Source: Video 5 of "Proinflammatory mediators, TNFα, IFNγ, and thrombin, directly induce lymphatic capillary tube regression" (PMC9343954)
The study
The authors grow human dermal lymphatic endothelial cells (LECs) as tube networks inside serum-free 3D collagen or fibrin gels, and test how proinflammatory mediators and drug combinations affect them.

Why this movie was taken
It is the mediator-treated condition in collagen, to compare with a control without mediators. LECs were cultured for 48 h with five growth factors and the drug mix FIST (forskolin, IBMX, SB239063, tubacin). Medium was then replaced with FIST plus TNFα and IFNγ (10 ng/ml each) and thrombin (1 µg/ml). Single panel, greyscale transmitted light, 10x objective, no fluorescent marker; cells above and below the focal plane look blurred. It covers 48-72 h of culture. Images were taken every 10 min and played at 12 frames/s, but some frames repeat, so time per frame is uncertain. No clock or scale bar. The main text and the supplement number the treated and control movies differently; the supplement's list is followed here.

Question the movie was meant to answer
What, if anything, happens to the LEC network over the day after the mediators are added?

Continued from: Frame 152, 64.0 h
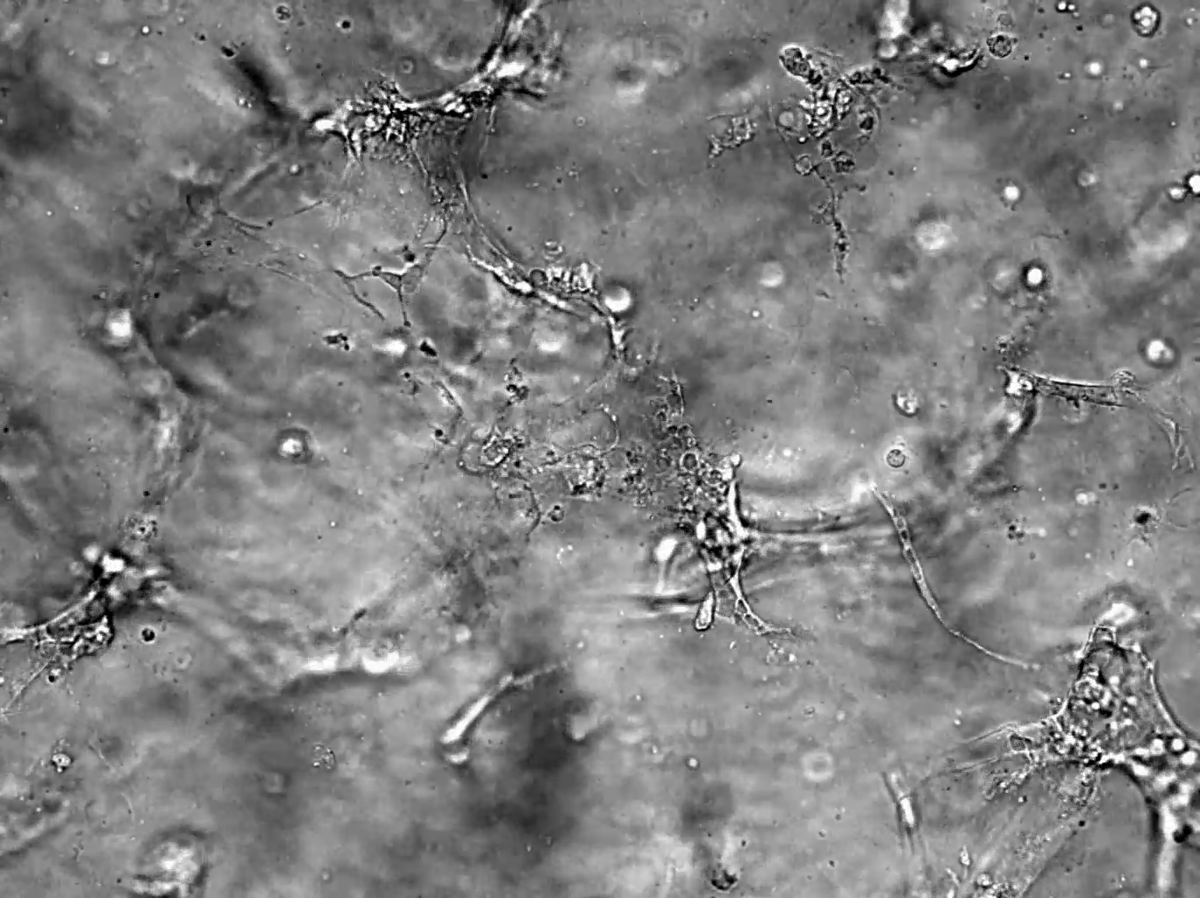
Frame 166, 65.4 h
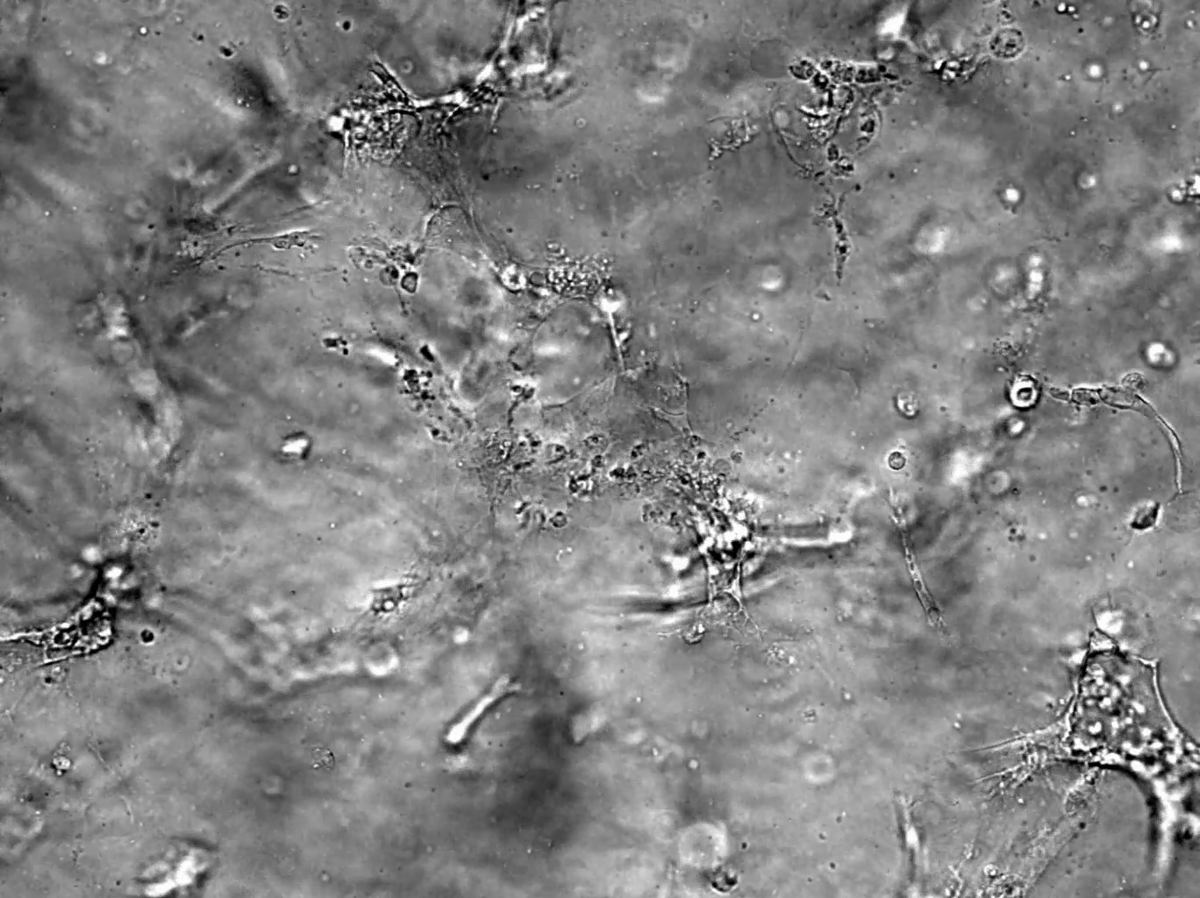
The endothelial network is now losing a main cord as well as its repairs, while more cells round up or fragment. The hub's right arm, which ran slightly out of focus toward the two-armed cell, draws back to a short stump with a bright knob by 65.2 h. The two-armed cell's body rounds by 64.9 h and parts from its outer arm, which thins into a curved thread. Rounding at one end and recoil at the other suggest adhesion loss under tension.

The small cell withdraws its long process steadily from 64.5 h without securing the lower-right clump, so even slim extensions are failing. The branched cell below the upper cord breaks into dark, rounded bodies from about 64.7 h, and more granules gather around the lobe. Cytokine-driven apoptosis is increasingly plausible, though unproven.

Some movement and spreading persist. Beneath the lobe, the process on the old thread thickens into a small spindle by 64.2 h and a bubbly body by 64.4 h, then shifts along the thread toward the lobe; it is probably a cell using that track. A thin veil with an arched edge broadens below the upper cord, and another fine web appears between the upper sheet and hub, perhaps residual Rac-driven protrusion.

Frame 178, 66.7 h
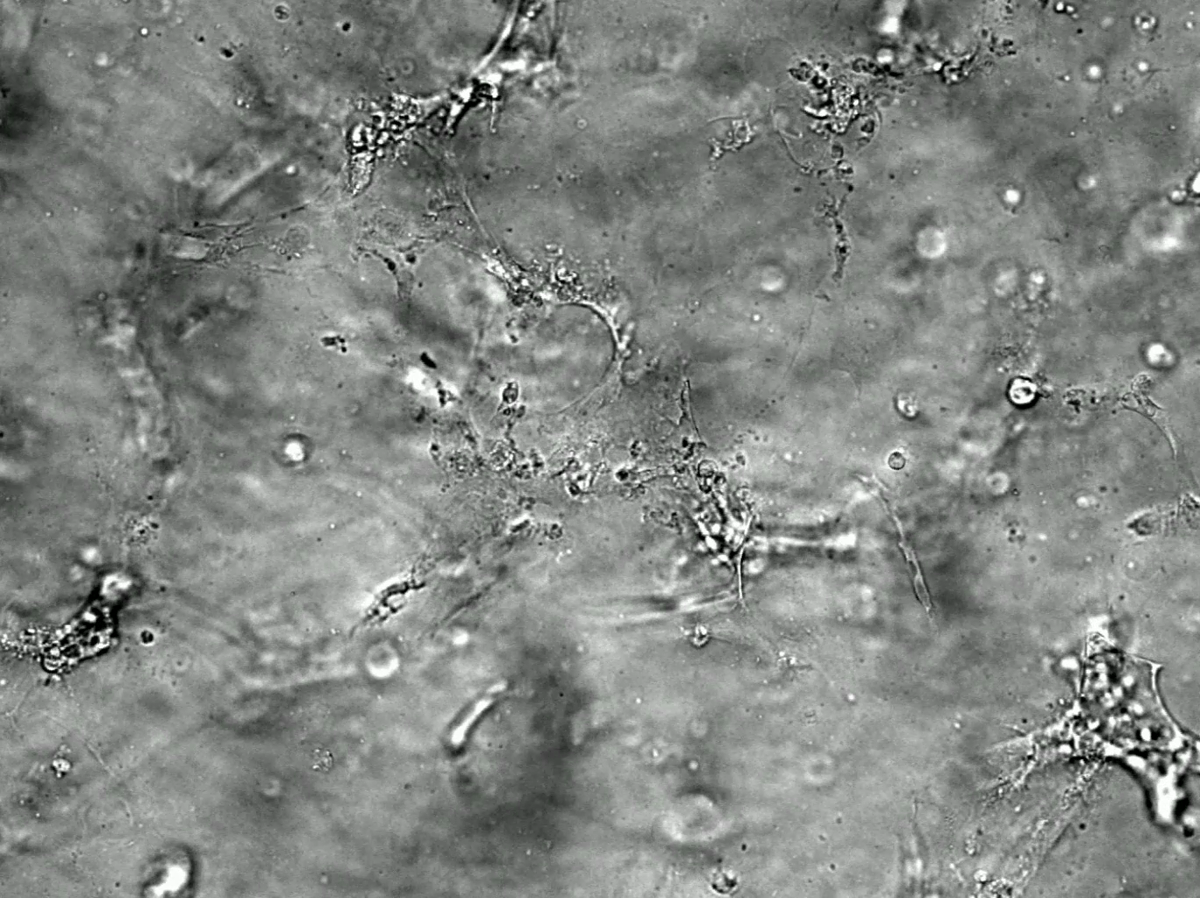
The endothelial cells give up more spread fronts and contract into compact, granular hubs, but the spreading is moving to isolated cells rather than ending. Below the upper cord, the veil loses its arched edge by 65.9 h and fades, leaving one margin as a narrow strand to the upper sheet. Between 66.3 and 66.5 h, the cord's left end draws into a bubbly mass with a rounded lobe. Persistent contractility with weakening matrix adhesion would explain collapse into a strand and blebs. The far-left hub becomes granular along its outer arm, the two-armed cell's remnant fades and breaks up, and the lower-right clump shortens its leg and compacts, consistent with advancing injury but not proof of death.

The clearest reversal is at the right edge. The cell that rounded up at 56.2 h and stayed compact for almost ten hours elongates by about 66.0 h and by 66.7 h joins a flat, spread sheet at the edge of the view. Long rounding therefore did not mean death in this cell. The upper sheet's straight, knobbed process becomes a smooth arc by 65.9 h, and the bubbly body beneath the lobe elongates. The branched cell's dark bodies give way to a tapering process by 66.5 h, so its earlier fragmentation may have been partly reversible, though defocus could contribute.

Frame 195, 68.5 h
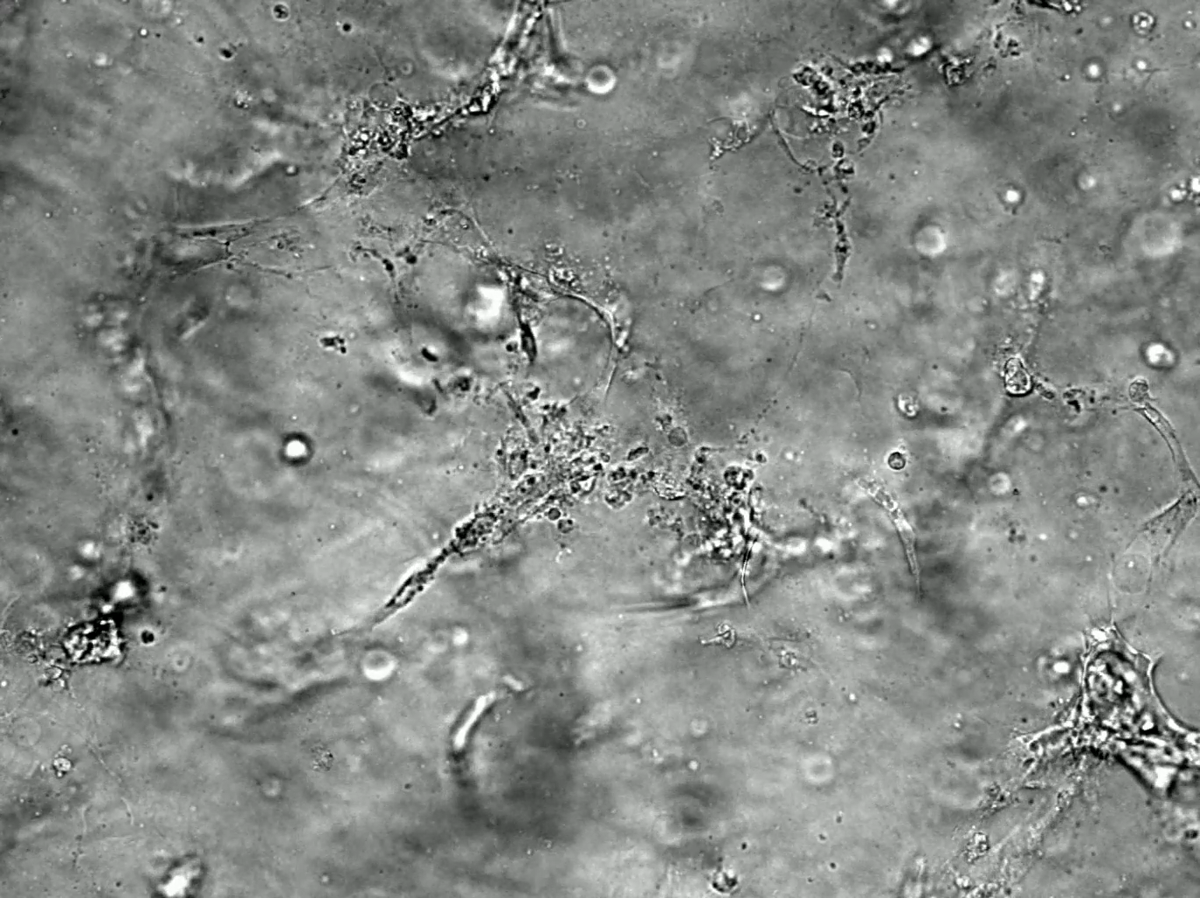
Some endothelial cells spread and reconnect further, although the main hubs decline. By 67.0 h the bubbly body beneath the lobe stretches into a spindle, and by 67.3-67.7 h it merges with the lobe along a smooth, inward-curving edge, as expected of a load-bearing adhesion. A neighbouring process withdraws into the lobe by about 67.9 h. The new arm then narrows and turns beaded by 68.5 h, probably as contraction overtakes spreading, but it still holds.

At the right edge, the formerly rounded cell keeps flattening and by 67.7 h forms thin, veil-like strands that appear to join the two-armed cell's old outer arm to the lower-right clump, although overlap in depth is possible.

Elsewhere decline continues. The hub's right stump breaks into rounded blobs by 67.0 h, its upward process disappears, and granules crowd around it; the small cell shortens and roughens. Cytokine-driven apoptosis probably proceeds unevenly, leaving survivors with working protrusion and adhesion.

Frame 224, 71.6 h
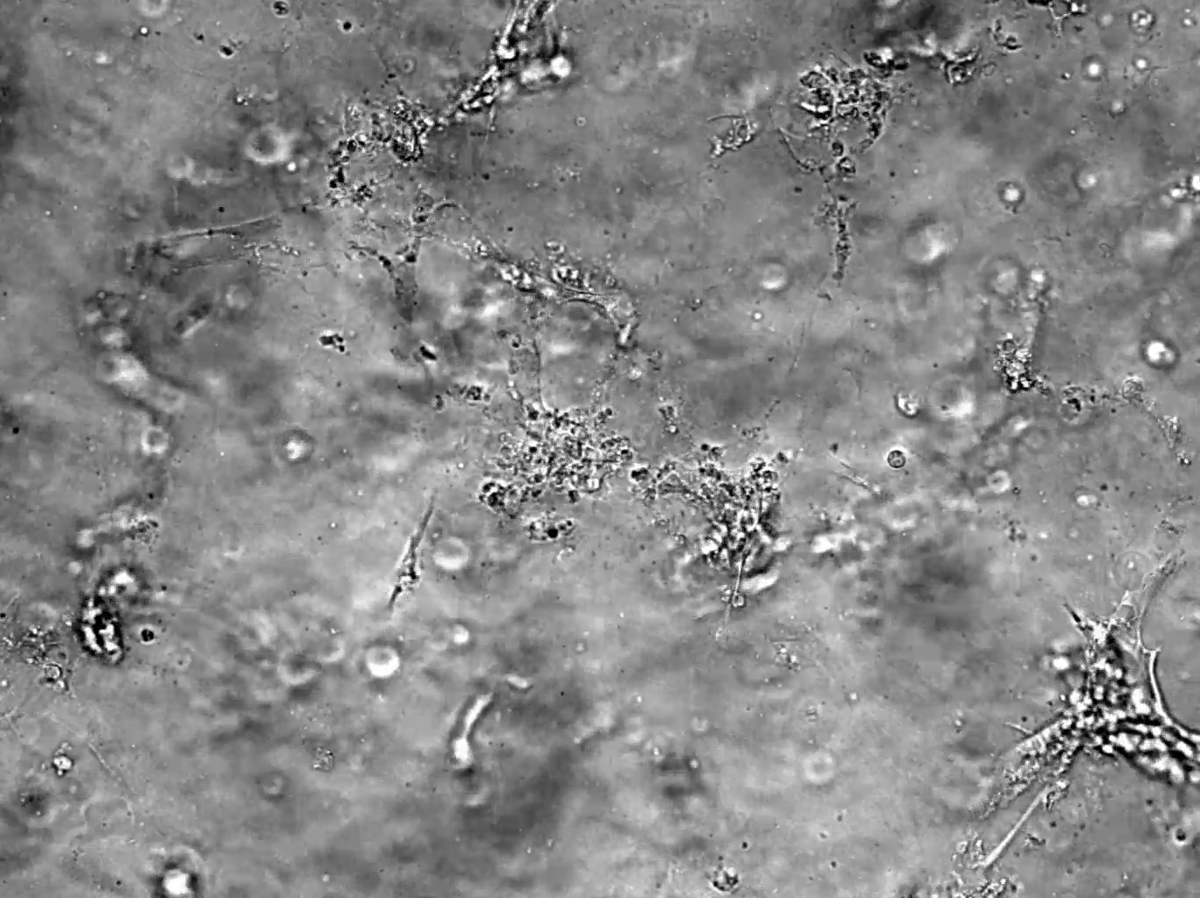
The endothelial network ends the day mostly as separate granular hubs, with a few mobile survivors. The lobe's new join fails by 69.0 h: the lobe side balls into a bubbly knob, while the spindle recoils as a separate cell. That cell shortens until about 70.3 h, then sends a fine process upward and re-elongates by 71.6 h, so it remains viable despite losing its partner.

The lobe and hub instead break into clustered round bodies that do not re-spread. The upper sheet holds its curved arm until about 70.0 h, then withdraws it into a blebbed stub by 71.0 h. At right, the old outer arm becomes beads, and the veil-like cell lets go of the lower-right clump and narrows to a spindle by 69.4 h. It then spreads back and meets the clump's upper process by about 71.2 h; by 71.6 h a broad band appears to join them, although overlap in depth is possible. The small cell thins to a thread, and the clump compacts but keeps slim processes.

Persistent contraction with failing adhesion, and probably cytokine-driven apoptosis, fits this uneven collapse. Without a death marker, apoptosis is not proven.

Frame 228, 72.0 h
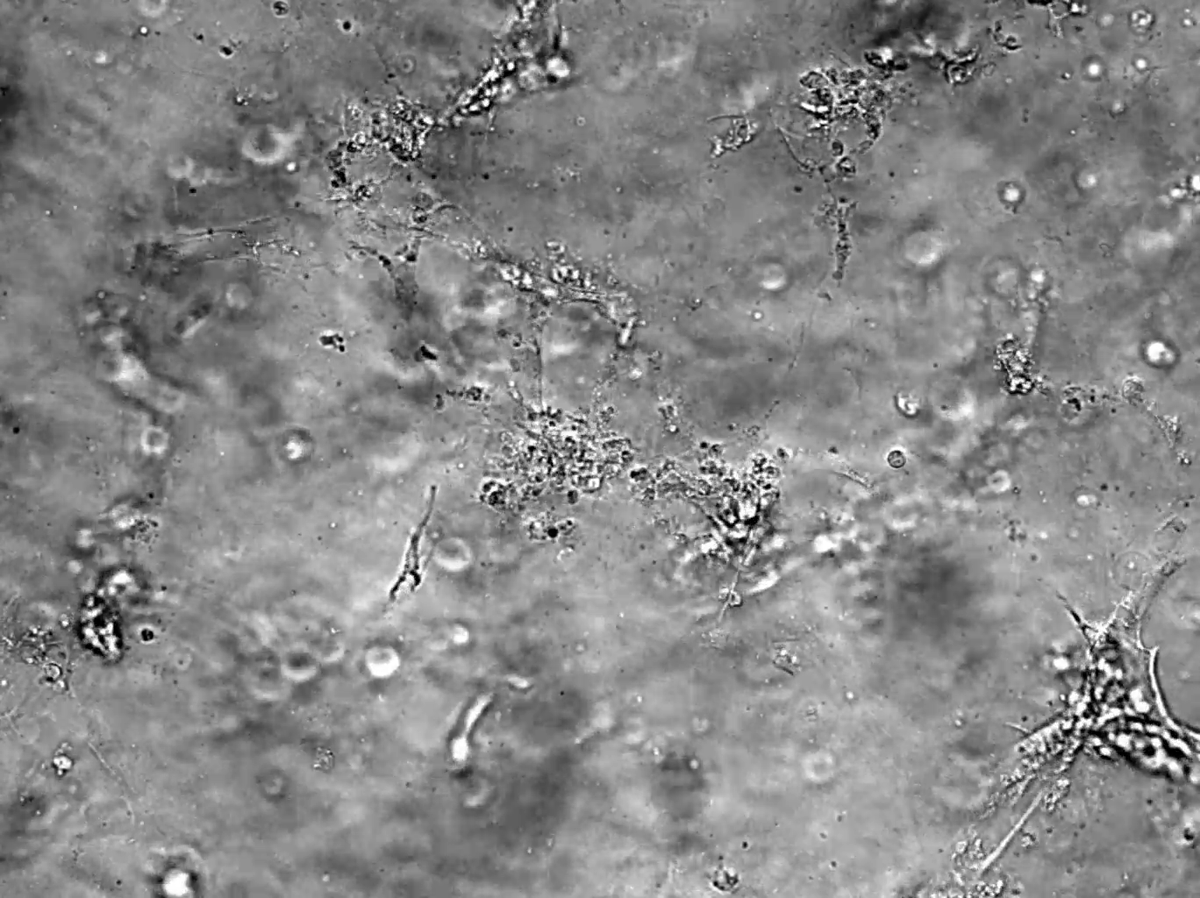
The endothelial network does not recover in the final half hour: its main hubs stay as collapsed clusters, with a few live cells still moving among them. The round bodies of the lobe and hub barely rearrange and do not re-spread, as expected of dead or dying cells. The lone spindle cell instead thins its granular middle and splits its lower end into a small fork, so it is still probing the collagen. Beneath the hub, a slightly defocused cell draws out from a compact wedge by about 71.9 h, sending a slender process toward the blurred cells at right; contact is unproven. The lower-right clump keeps its broad join to the right-edge cell and a fine upward spike, while its lower leg becomes more granular.

Over the day, a joined network became separate hubs, scattered survivors and one late local link, despite FIST. Early contraction, repeated failure of new links and later fragmentation fit combined thrombin and cytokine action. In the paper's control without mediators, the network of the filmed field is still joined at 72 h, which supports the mediators as the cause if both cultures had the same medium change. Apoptosis still needs a death marker.

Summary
Lymphatic endothelial cells keep a network together through cell-cell junctions, collagen adhesion and a balance between contraction and extension. At 48.0 h, spread cells form a joined sheet and cords. By 48.4 h thin cells have drawn in and the sheet's corner recoils, fast enough to fit thrombin-Rho contraction, although the medium change could contribute. By 53.3 h the sheet is mostly strands, yet cells send out new processes. From 54 to 61 h cells repeatedly swap links: slim processes find apparent partners, then most fail. By 58.8 h the network is pulling into separate hubs. Between 62.2 and 65.4 h the strap, the bright cell's link and the hub's right arm fail, while granular bodies multiply. Some cells re-spread late: a body beneath the lobe rejoins it at 67.3-67.7 h but parts by 69.0 h, and a right-edge cell that had been round since 56.2 h spreads by 66.7 h. By 72.0 h the lobe and hub are clustered round bodies, consistent with death. A spindle cell, the bright cell and the lower-right clump persist, the clump with an apparent new link to the right-edge cell from about 71.2 h.

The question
The network collapses over the day after mediators are added: it retracts, disconnects and largely fragments, with only brief or local repair despite FIST. The 48.0 h frame shows the joined network, 53.3 and 58.8 h its thinning with partial repair, 64.0 h broken links and granular bodies, and 72.0 h the collapsed hubs with few survivors. In the control without mediators (Video 4 in the supplement's list), cells also remodel and some thin, but sheets and cords in the filmed field stay joined to 72 h. This supports the mediators as the cause, provided the control had the same medium change; it rests on one field per condition and on the supplement's numbering. With the same mediators plus further inhibitors (Video 9), links are lost early but cords remain and cells do not fragment this way, so the full collapse is not inevitable under these mediators. The three mediators cannot be separated. Apoptosis has no marker, lumens are not resolved, one focal plane hides some links, and exact times are uncertain.

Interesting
1. Cells kept forming slim links while spread fronts failed (54.4, 58.8, 61.0 h). Contractility may limit Rac-driven spreading while tubacin-stabilised microtubules support thin growth. The pattern is fairly sure, though some spreading returned late; the mechanism is speculative. Test: omit tubacin or add a ROCK inhibitor, with Rac and RhoA biosensors and VE-cadherin imaging.

2. Granularity and rounding were sometimes reversible: the oval cell turned granular at 57.5-57.7 h and recovered its outline by 57.9 h, though its cluster later stayed fragmented, and a right-edge cell re-spread after almost ten hours as a round body. Blebbing or rounding may precede a commitment to death. Confidence is moderate, since focus and cell identity are uncertain. Test: live caspase-3/7 and membrane-integrity dyes, with and without a caspase inhibitor.

3. The lobe regrew a process along its lost arm's line at 58.4 h, a straight thread remained there at 59.4 h, and from 63.1 h another process appeared on that thread, becoming the cell that rejoined the lobe at 67.3-67.7 h. Retraction fibres or aligned collagen may guide repeated repair. Confidence is low to moderate, from one track. Test: collagen reflection imaging with labelled membranes, and laser-cutting the track before regrowth.

